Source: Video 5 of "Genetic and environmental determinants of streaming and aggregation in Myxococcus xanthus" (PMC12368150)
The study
The authors film starving M. xanthus, a rod-shaped soil bacterium that glides on surfaces, and test how streams (regions of aligned, moving cells that persist over time) relate to the start of aggregates (regions of increased cell density). They compare two cell densities of wild type and two motility mutants.

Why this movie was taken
It is one of several wild-type (DK1622) examples at high cell density (1.25 x 10^10 cells/mL), spotted on TPM starvation agarose. About 1 cell in 20 expresses tdTomato and only this channel is shown, in greyscale; brighter areas hold more labelled cells. The suspension was not homogeneous, so clumps of cells can be present from the start; the paper calls these preexisting, non-developmental aggregates. Single panel, a 400 by 400-pixel crop, one frame per minute, printed clock 0 to 409 min. A printed label names the phase ("Pre-stream" in the first frame). Scale bar 50 µm.

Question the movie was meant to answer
Where and when do cell alignment and dense regions appear or change in this field, and what happens to any clumps present at the start?

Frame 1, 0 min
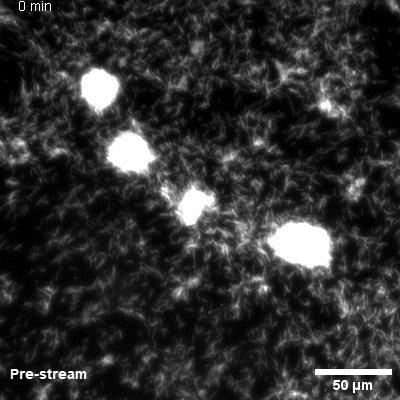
Starving *Myxococcus xanthus* cells are at the start of a collective response, and here they form a dense but disordered mat. Each cell is a flexible rod several micrometres long. From other work, it glides along its long axis using type IV pili that extend and retract (S motility) and Agl–Glt focal-adhesion motors (A motility), and periodically reverses by swapping its leading and trailing poles. Collisions between rods and trail-following tend to align neighbours. Under starvation, signals such as C-signal reduce reversals, and cells gather into mounds that can mature into spore-filled fruiting bodies. The movie asks whether aligned streams precede and feed such aggregates.

Only about 1 cell in 20 carries tdTomato, so the dark gaps probably hold unlabelled cells too. Labelled cells appear as short, curved wisps pointing in many directions, with only small local patches of shared orientation, fitting the "Pre-stream" label. Density is already uneven: four compact clumps, roughly 20–40 µm across, stand in a loose diagonal row. Being present at time zero, they are most likely preexisting clumps from the uneven suspension rather than products of development. Their signal is saturated, so packing and cell orientation inside them cannot be read. Whether they hold, disperse or recruit neighbours is still open.

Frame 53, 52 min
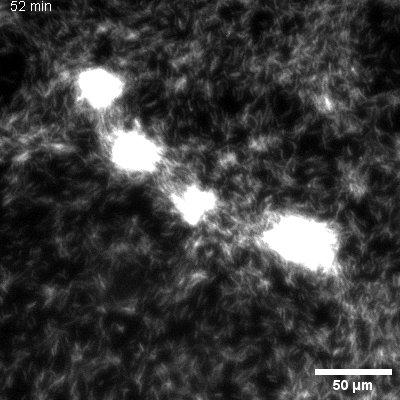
The four preexisting clumps are holding their places but now exchange cells with the surrounding mat, and the first local alignment appears between them. Their smooth outlines fray into short projecting rods by 17 min. Labelled cells then build up in the gaps between the upper three clumps, where by 52 min many rods lie roughly along the line joining neighbours. Toward the largest clump the bridge is looser and less ordered.

Probably rods gliding along clump edges, and along the slime trails and contacts between them, are being channelled into these gaps. The clumps' saturated footprints broaden by about a third, nearly all of it by 35 min. Outward spreading or recruitment could each do this, but labelled rods throughout the mat also brighten by about a third, so part of the broadening may be stronger fluorescence per cell instead of more cells.

Elsewhere the mat stays mostly disordered, and several small bright clusters have become more diffuse. The "Pre-stream" label is gone by 35 min, but no long stream crosses the field yet, so alignment here is patchy and centred on existing dense regions.

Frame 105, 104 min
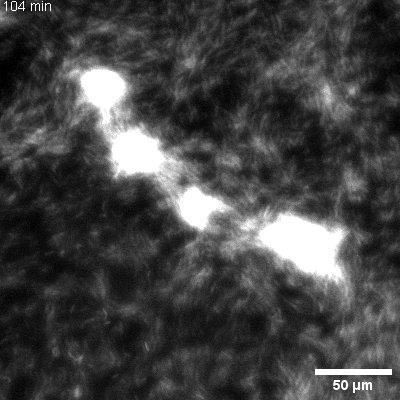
The preexisting clumps are becoming joined into a chain as the aligned bridges between them persist. They stay put, but their outlines are drawn toward one another. The uppermost clump grows a tapering tail toward its neighbour, clearest by 104 min, and the third sends a pointed extension toward the largest clump, where the bridge was loosest. The largest clump also draws out its far corners, one continuing into a curved tail of labelled cells in the mat, so exchange is not confined to the gaps.

Reversing rods probably shuttle along these shared tracks, each passage reinforcing alignment. Tails could be cells leaving or arriving; still frames cannot give net flux. None of the clumps shrinks: each saturated footprint grows by about a fifth to a quarter. The mat brightens by about as much, though, so this is not firm evidence of recruitment.

In the mat above the chain, faint parallel streaks now extend over longer distances than at 52 min, suggesting wider alignment, though softer focus from about 69 min smooths individual rods and makes this tentative. No new compact aggregate has appeared.

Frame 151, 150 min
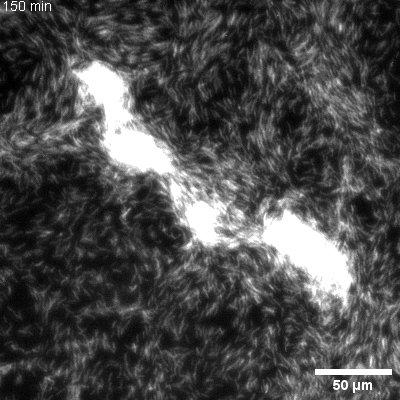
The upper two preexisting clumps are fusing: labelled cells pack into the gap between them until, by 142–150 min, a broad saturated neck joins them. Filling continues after focus sharpens at about 127 min, so it is not just a focus effect. Both clumps lengthen along the chain, and the largest also becomes longer and more slanted, its far end trailing into the mat. Probably aligned rods carry material along the shared axis, reshaping clumps into stream-like bodies, although net flux remains unknown.

The third clump loses its pointed extension, and its dense core lies roughly 10 µm farther down the chain side, so "staying put" is now only approximate. Its link to the largest clump remains loose, with individual rods resolvable.

The sharper view supports wider alignment: coherent patches curve through the mat above the chain, and a band beside the second clump leads toward the new neck. Below the chain, rods remain sparser and more disordered. No separate new aggregate is evident.

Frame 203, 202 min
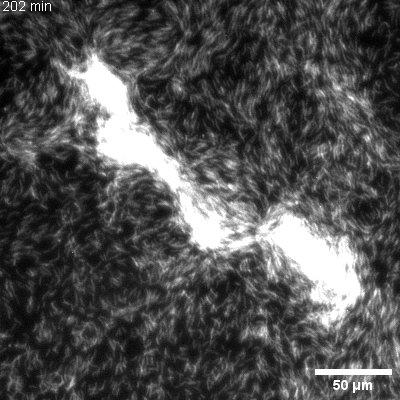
The preexisting clumps are now merging into a nearly continuous, stream-like body. Labelled cells pack the gap between the second and third clumps, and by about 176–185 min a saturated neck makes the upper three one elongated mass. The third clump also spreads toward the largest, and the loose link there tightens into a waist. By 202 min resolvable rods converge on this narrow point from the third clump's flank and fan out again into the largest clump. Probably cells entering from both sides share the same tracks, so steric alignment and trail-following focus them into one lane.

The largest clump advances its far end roughly 10–15 µm into the mat. That end becomes mottled, suggesting looser packing and outward spreading, though recruitment could contribute. The uppermost tip draws out short, forked tails.

The surrounding mat keeps curved, aligned patches above the chain but forms no distinct new aggregate, so the densest streaming still follows the original clumps.

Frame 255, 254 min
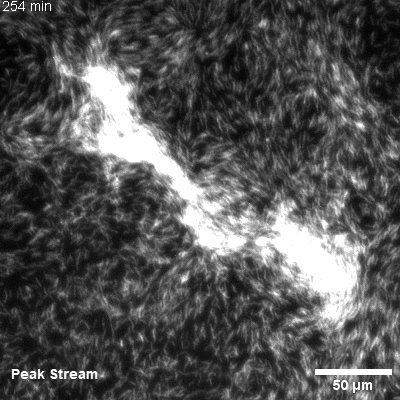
The joined clumps have stopped consolidating and begin to loosen, while streaming reaches the phase the authors label "Peak Stream" (printed by 245 min). The dense area is greatest near 200 min and is about a tenth smaller by 254 min, although the mat keeps brightening, so this decline is not simply fading label. Rods become resolvable along the flanks of the chain and dark gaps open within its saturated mass, especially in the third clump, whose core thins and turns mottled. The uppermost tip draws back roughly 5–10 µm, leaving a fan of rods, and the largest clump's far end breaks into curved, aligned strands. Probably cells are moving outward along tracks faster than others replace them, which favours dispersal over recruitment, though lower signal could also reflect thinning layers.

The lane between the third and largest clumps shifts and becomes less packed than at 202 min, without broadening into a neck. It probably carries ongoing traffic rather than steady accumulation.

Above the chain, the mat keeps its broad, curved, aligned patches; below, order remains weaker. Peak streaming has not yet produced a distinct new aggregate in this field.

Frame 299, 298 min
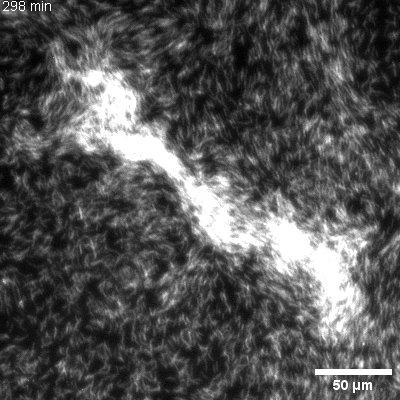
The preexisting clumps are losing their separate identities as their cells spread into a more even, continuous stream. The uppermost clump loosens visibly: its saturated core opens into a mottled mesh of resolvable rods, leaving a small bright remnant near the tip. The largest clump narrows and breaks up along its flank, while its far end frays and reaches roughly 10 µm farther into the mat. This strengthens the case for dispersal, although thinning layers could also lower the signal.

Between the third and largest clumps, a curved lane of aligned rods thickens by about 269 min, and by 298 min a broad, uneven band joins them. The third clump's gaps also partly refill, though softer focus at the end may exaggerate this. Probably cells shed from neighbouring clumps are redistributing along shared tracks.

The "Peak Stream" label is gone by 276 min, yet alignment persists along the chain, and in the mat above it is as strong as at any earlier time. Below the chain the mat is by now almost equally bright but still poorly aligned, so a shortage of labelled cells does not explain its disorder. No new compact aggregate appears.

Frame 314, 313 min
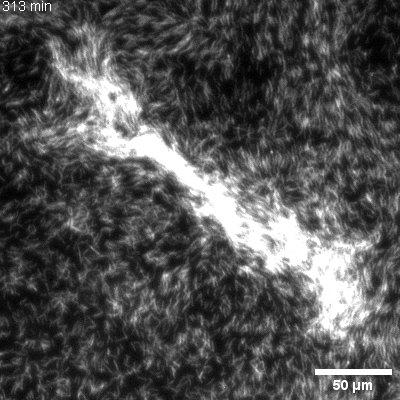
The joined clumps are being remodelled into a straighter, stream-like lane in the middle while both ends keep loosening. The third clump's bulge and the uneven band beyond it draw into one line, so that by about 306–313 min a nearly straight body of packed cells runs from the second clump almost to the largest. The middle of this lane also moves sideways, roughly 6–10 µm toward the mat above, so that about three quarters of the dense area now lies outside the four original footprints. Probably rods moving back and forth along a shared axis align their neighbours and smooth out bends. At a few micrometres per minute (known from other work), gliding could do this within 15 min.

The uppermost clump loses most of its remaining dense core. It thins into a strand with dark gaps, ending in a fan of aligned rods, while a second arm of resolvable rods leaves the second clump's outer side. The largest clump also turns more mottled, and a narrow, looser junction now separates it from the lane. Gaps appear before the sharpest view at 310 min, so focus alone does not explain the dispersal. No separate new aggregate forms, but cells are gathering along a path the clumps did not occupy.

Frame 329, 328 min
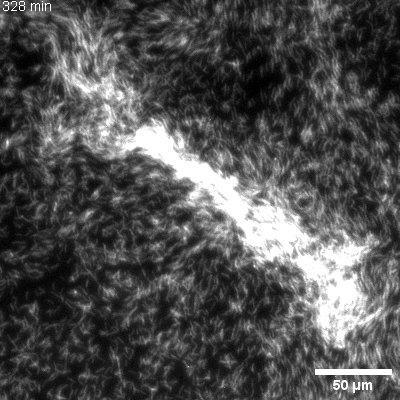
The joined clumps are now behaving asymmetrically: the upper end disperses into the mat while the rest holds together as one stream-like body. The uppermost clump gradually loses its last dense core, and by 326–328 min only a loose mesh and fan of resolvable rods remains. The arm on the second clump's outer side also thins, leaving the packed lane with a blunt end near that clump. Probably departing cells are no longer matched by arrivals there, although some may have moved into the lane.

The lane keeps moving, its middle shifting about 6 µm farther toward the mat above. Ground there that was ordinary mat at 300 min is now packed, and about four fifths of the dense area lies off the original footprints. Cells are therefore being relocated even though the total dense area is falling.

At the other end, the looser junction with the largest clump fills by about 316 min and stays filled, so loosening there has paused. The largest clump remains mottled but dense, advances its tip by somewhat under 10 µm, and extends a curved strand of aligned rods from its outer flank. Probably traffic along the lane supplies it while cells also leave at its edges; net flux remains unknown.

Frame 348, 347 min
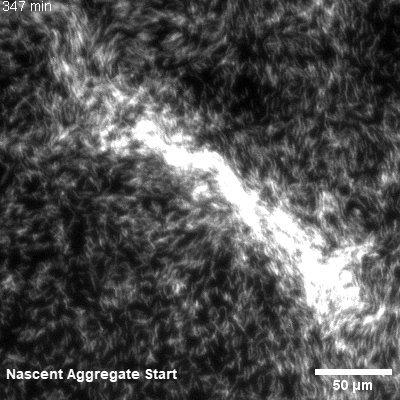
The authors print "Nascent Aggregate Start" from 330 min, and their legend for this movie attributes the nascent aggregate to cells redistributed from several preexisting clumps. The label points to no site, but the packed lane fits best. It slims into a tighter, bent band and slides another 6–8 µm toward the mat above, so that by 347 min about five sixths of the dense area lies outside the original footprints. Probably rods join its upper flank and leave its lower one, since total dense area falls by roughly a tenth while the lane's new ground fills. It remains an elongated body continuous with the largest clump, not a rounded mound, so redistribution is clearer than net aggregation.

The largest clump reverses its earlier advance: its dense far edge draws back roughly 10–15 µm, mostly at about 341–346 min, leaving detached strands and small patches. The second clump's blunt end also thins into the loose mesh.

On the lane's lower flank, a loose patch condenses by about 341 min into a cluster roughly 15 by 9 µm, already smaller by 347 min. It lies near the third clump's original centre, on the track the lane has just left, so it is more probably a fragment left behind than an early aggregate.

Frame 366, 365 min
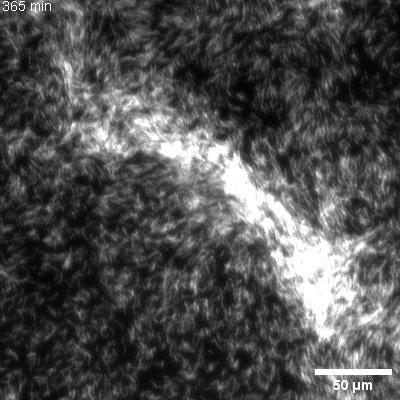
The stream-like body keeps losing cells at its upper end while the rest is drawn out along one axis. The second clump's blunt end, still compact at 347 min, opens into a mesh of resolvable rods, and by 365 min the neighbouring bend is reduced to small dense patches. The continuous dense lane therefore begins farther down and, still sliding about 6 µm toward the mat above, packs more tightly on its new ground. Rods on the track it has left become dimmer and lose their shared direction, so alignment there depends on the dense traffic that has moved away.

Gaps between aligned rods open where the lane meets the largest clump, clearest at 356–362 min. That clump loses much of its outer lobe and its dense core narrows, while its tip re-extends roughly 5–10 µm, partly undoing the earlier retreat. Probably rods are realigning with the lane as others escape sideways; net flux remains unknown.

The small cluster on the lane's lower flank fades by about 358 min, so it was a transient fragment. A different patch, roughly 15 µm across, stands out from about 355 min in the upper mesh, beside the second clump's old site. The "Nascent Aggregate Start" label is gone by 362 min; the packed lane remains its likeliest subject, with no rounded mound.

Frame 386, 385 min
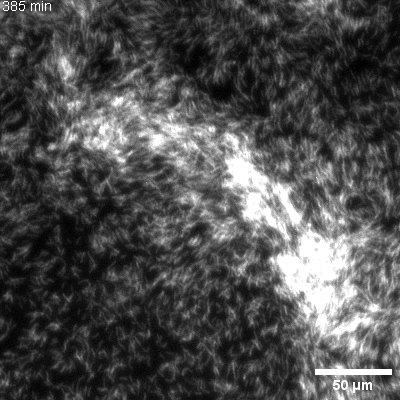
The stream-like body is breaking into two dense parts as the lane parts from the largest clump. By about 372–375 min the junction opens into a narrow looser zone, still crossed by aligned rods, so traffic could continue there. The lane is now a separate dense body roughly 65 by 28 µm, standing where there was only ordinary mat at about 300 min. It is therefore the clearest new dense region here and the best match to the nascent aggregate in the authors' legend, although it is elongated and formed by relocation, with no sign of net gain for the field.

From about 375 min this body also splits lengthwise, and by 382–385 min a thin, dense strand runs beside its main part. Probably rods keep following parallel tracks while fewer arrive to fill the spaces between them. Upstream, the small dense patches at the former bend dissolve into a mesh of resolvable rods, continuing the loss from the upper end; the bright patch in that mesh keeps its place.

The largest clump broadens toward its lower flank instead of continuing to lengthen, with little change in its dense area. Its densest core shortens by somewhat under 10 µm, while looser aligned strands still reach its former tip. The clump could simply be rearranging, so this is not clear recruitment.

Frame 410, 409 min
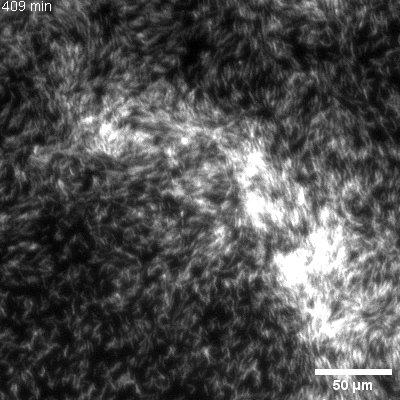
The remaining dense bodies are loosening, so neither the old clumps nor the relocated lane has become a stable mound by the end. The thin strand beside the lane persists until about 401–405 min, then frays into resolvable rods, and the lane shrinks to a pair of mottled patches with roughly a quarter to a third less dense area than at 385 min. Aligned rods still span the gap to the largest clump, so cells can probably keep crossing without accumulating.

The largest clump hardly changes its outline but loosens inside: its saturated area falls by about a quarter, fastest after 397 min, and by 401–409 min dark gaps divide it into a dense flank piece, a looser lobe toward the lane and a separate patch at its tip. Probably cells leave along several tracks faster than the lane replaces them, although thinning layers could also lower the signal.

In the upper mesh, the patch beside the second clump's old site has held its place within a few micrometres for about 55 min and is slightly brighter than before. At 10–15 µm across it could be a small nascent aggregate or a remnant of the dispersed clumps. The mat above the chain is less aligned than at 300 min but more so than at the start. In other work, small aggregates often disperse because cells nearby move longer when heading away (PMC10654071); nothing here tests that.

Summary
Starving *M. xanthus* rods glide, reverse and, as known from other work, align through collisions and trail-following, so dense groups can become shared tracks. At 0 min, four compact preexisting clumps stood in a row within a disordered mat. By 52 min, aligned rods bridged the gaps between the upper three, and by 150 min the upper two had fused. By about 176–185 min three formed one elongated mass, while the mat above the chain had gained broad, curved, aligned patches. The dense area peaked near 200 min and was shrinking by the authors' "Peak Stream" label (240–269 min). By 298–313 min the clumps had been remodelled into a stream-like body, which then slid sideways onto ground that had been ordinary mat. The upper end dispersed (313–365 min), the relocated lane parted from the largest clump (372–375 min), and the dense bodies were loosening by 409 min. Probably shuttling cells first linked the clumps, then left faster than they were replaced, but net flux was not measurable.

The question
The movie answers partly. The clumps neither stayed fixed nor matured into a visible mound, but linked, elongated and largely dispersed (compare 0, 150, 298 and 409 min). Alignment first appeared between clumps (by 52 min), then spread through the mat above (104–150 min), was strongest at about 270–300 min, and weakened afterward, though it stayed above its starting level. The mat below never became clearly more ordered.

The authors' legend says a nascent aggregate arose here at about 330 min from cells redistributed from the clumps (label 330–359 min). The best match is the packed lane. By 347 min about five sixths of the dense area lay outside the original footprints, and by 375 min the lane was a separate body roughly 65 by 28 µm. It was elongated, and it loosened by 409 min. A 10–15 µm patch in the upper mesh, present from about 355 min to the end, is a second, smaller candidate. The label marks no site, so neither is certain. Redistribution is well supported; net accumulation is not, because saturation hides density. Labelled mat signal also roughly doubled by 280 min, even far from the clumps and in the authors' other high-density movies, so early footprint growth may partly be brighter cells.

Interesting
1. About half of the dense area is lost after 300 min, the upper end first. Cohesion or reversal behaviour may change during starvation, or labelled cells may simply mix with unlabelled neighbours. In other work, dispersal came mainly from longer runs away from small aggregates (PMC10654071). Dispersal of label is fairly certain; its cause here is not. Labelling all cells in a second channel and tracking reversals would separate these.

2. The middle lane moves toward the better-aligned mat at about 0.4 µm per minute, ending roughly 40 µm from its path at 298 min, while the largest clump's core shifts 10–15 µm the opposite way. Stage drift therefore cannot explain it. This is far slower than gliding, so cells may join one flank and leave the other, or aligned neighbours may bend the stream. I am confident of the shift, unsure of the mechanism; single-cell tracking would test it.

3. Alignment grows above the chain, with local order roughly doubling by 270–300 min, but hardly changes below. The lower mat began dimmer yet was almost equally bright by 300 min, so a later shortage of labelled cells is not the explanation. Early density, slime trails or agar texture could be. I am fairly sure of the difference, less so of its cause. Orientation mapping with total-density imaging, across replicates and rotated agar, would test it.

